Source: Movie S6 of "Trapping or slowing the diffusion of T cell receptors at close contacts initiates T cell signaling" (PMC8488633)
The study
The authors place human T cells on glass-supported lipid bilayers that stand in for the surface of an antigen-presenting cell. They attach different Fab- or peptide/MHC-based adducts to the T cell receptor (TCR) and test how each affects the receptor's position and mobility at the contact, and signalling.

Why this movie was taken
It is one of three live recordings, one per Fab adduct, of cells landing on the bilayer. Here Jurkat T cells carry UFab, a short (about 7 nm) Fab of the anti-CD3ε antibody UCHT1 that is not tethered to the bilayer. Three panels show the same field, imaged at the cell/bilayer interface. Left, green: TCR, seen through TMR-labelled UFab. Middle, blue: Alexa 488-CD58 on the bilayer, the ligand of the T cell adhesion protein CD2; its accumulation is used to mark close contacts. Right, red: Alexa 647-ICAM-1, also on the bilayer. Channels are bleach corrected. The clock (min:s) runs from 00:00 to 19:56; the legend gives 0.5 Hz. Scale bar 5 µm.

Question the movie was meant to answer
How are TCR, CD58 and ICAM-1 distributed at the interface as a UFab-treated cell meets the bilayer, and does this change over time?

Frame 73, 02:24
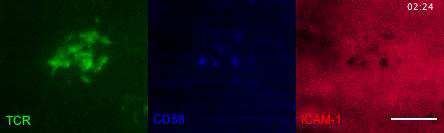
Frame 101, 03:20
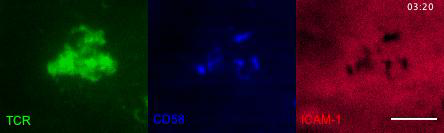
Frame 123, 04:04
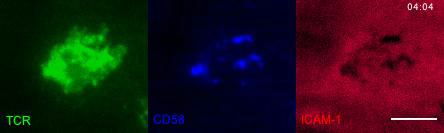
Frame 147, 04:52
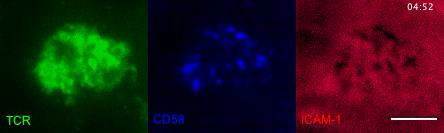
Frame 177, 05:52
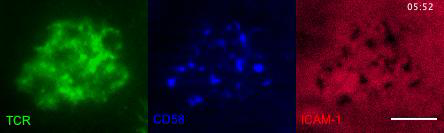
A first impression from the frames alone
ICAM-1 depletion does not scale with CD58: the deepest hole lies where TCR is only moderate. Frames: from 03:20 to 04:32 the upper streak and the left cluster both hold bright CD58, yet the ICAM-1 hole is nearly black under the streak and shallower and more diffuse under the left cluster, where TCR is brightest. Inference: close contacts may differ in gap height or packing, so CD58 brightness alone may not define how tight a contact is. A streak with less TCR and other tall proteins might flatten better. Uneven ICAM-1 illumination, the display floor and the faster remodelling of the left cluster are alternatives.

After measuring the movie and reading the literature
One adhesion patch briefly excludes more ICAM-1
In one young T cell contact, one of five tracked patches of the small adhesion ligand CD58 briefly pushed out the taller ligand ICAM-1 more completely than the others, but uneven background explains much of the first impression, and the amount of T cell receptor was not shown to matter.

The tests that would settle this could not be run: no membrane height, no raw images and no second UFab cell were available. What follows concerns one cell.

CD2 and CD58 bring the T cell so close to the bilayer that taller ICAM-1 is pushed out. The first reader saw two equally bright CD58 patches with unequal ICAM-1 holes and suggested that TCR might hinder flattening.

The unequal holes are seen. At matched CD58, with panels aligned for each patch, the upper streak keeps 0.10 of its pre-landing ICAM-1, the left cluster 0.40 and the right-hand patches 0.23. Within each patch ICAM-1 still falls as CD58 rises, so 'does not scale' is too strong.

Much of the left-versus-right contrast is background. The ICAM-1 field outside the cell drifts unevenly, and ICAM-1 around the left cluster is above its starting level; LFA-1 binding, drift and bleach correction cannot be separated. Against their own surroundings, left and right match (0.55, 0.53) and only the streak stands out (0.31). Later patches across the contact give 0.52-0.57.

The streak is 1 of 5 early tracks. Over the longer period 0 of 39 tracks, including it, are outliers. It is deep for about two minutes, then becomes ordinary as it breaks up.

A TCR effect is not shown. The right patches carry as much TCR as the left, with the panel near its ceiling. Over early cluster-frames the weak positive trend reverses when the streak is removed. Against this reading, track-level trends in S6 stay weakly positive (+0.42 on 5 tracks, +0.21 on 39). In S5 and S7 they are negative, with other adducts.

The movie was temporally filtered. Approximate inversion leaves the left hole about as shallow, and the panel offset does not alter the order.

Neither other movie repeats the finding clearly. S7 has 0 of 42 deep tracks, and depth follows CD58. S5 has 3 of 232, at about one site and with high TCR, where ICAM-1 holes follow TCR and CD58 is weak.

The source paper mentions ICAM-1 exclusion zones in the movie legends but plots no depth in the text and figures I opened. Variable ICAM-1 exclusion beside CD58 was quantified in a very similar system in PMC3150282. I therefore score this as a single, brief case of known scatter. A smaller gap or denser packing at the streak is inference only.

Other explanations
1. A tighter or denser patch at the streak, about 15%. For: excess at every CD58 level after alignment; 1 of 5 early tracks, z -3.0 on five tracks only. Against: all 11 early deep cluster-frames are this one patch; later 2 of 101 and 3 of 119 cluster-frames; 0 of 39 whole-life tracks are outliers; height not measured.
2. TCR keeps the membrane from flattening, about 5%. For: partial rho of local ICAM-1 with TCR is +0.27 over early cluster-frames, +0.42 on 5 early tracks and +0.21 on 39 tracks. Against: -0.22 over early cluster-frames without the streak, +0.11 later; -0.37 in S7 and -0.42 in S5 tracks, the opposite sign, with other adducts; unadjusted S7 correlations are positive, 0.36 to 0.66; TCR is near its ceiling. Not shown, not fully excluded.
3. LFA-1-bound ICAM-1 beside the left cluster raising its blurred floor: possible contributor. For: surround 1.06-1.21 of pre-landing and a raised area on the left. Against: no LFA-1 label; field drift or bleach correction would look alike.
4. Temporal filter smearing the faster left cluster: minor. Noise decay and lag correlations indicate a Kalman-type filter; inversion with an assumed gain of 0.8 leaves left at 0.47-0.55 against 0.50-0.56.
5. Panel offset: about 0.5-2.5 px, real, insufficient.
6. Additive haze or display offset: cannot be excluded without raw data.
The remaining 10% is shared by 3-6.

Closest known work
PMC3150282 (opened, passages): nearest. CD58 and ICAM-1 on a bilayer under T cells; per-synapse correlations -0.39 to -0.69; broad, non-bimodal intensities, a 'highly heterogeneous' interface; size-based exclusion of unbound ICAM-1 with local membrane separation modelled, ICAM-1 presumed able to tilt. Same: variable, incomplete ICAM-1 exclusion. Left as new: one patch followed in time beside TCR, which is only a single case.
PMC10036606 (opened, passages): CD2-stabilised small contacts excluding CD43/CD45; no matched-CD58 comparison in the passages read.
PMC4689476 (opened, passages): theory of gap height and TCR/LFA-1 patterning; not this comparison.
PMC8587899 and PMC12146755 (not opened, search openings only): synapse topography; bispecific engagers and gap size.

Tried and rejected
Filter lag: inversion barely changes the left cluster. Misregistration: per-cluster alignment keeps the order. Shading: background fit and surround ratio remove left-versus-right, not the streak. CD58 clipping: bins below ceiling give the same order. TCR bleed into the ICAM-1 panel: by eye only, the raised ICAM-1 area does not follow TCR. TCR as determinant: cluster-frame sign reverses without the streak, but track-level partials in S6 stay weakly positive, so it is unsupported rather than disproved. Cluster-frames are repeated views of few patches, so no p values are given; five early tracks cannot support a regression with several terms.

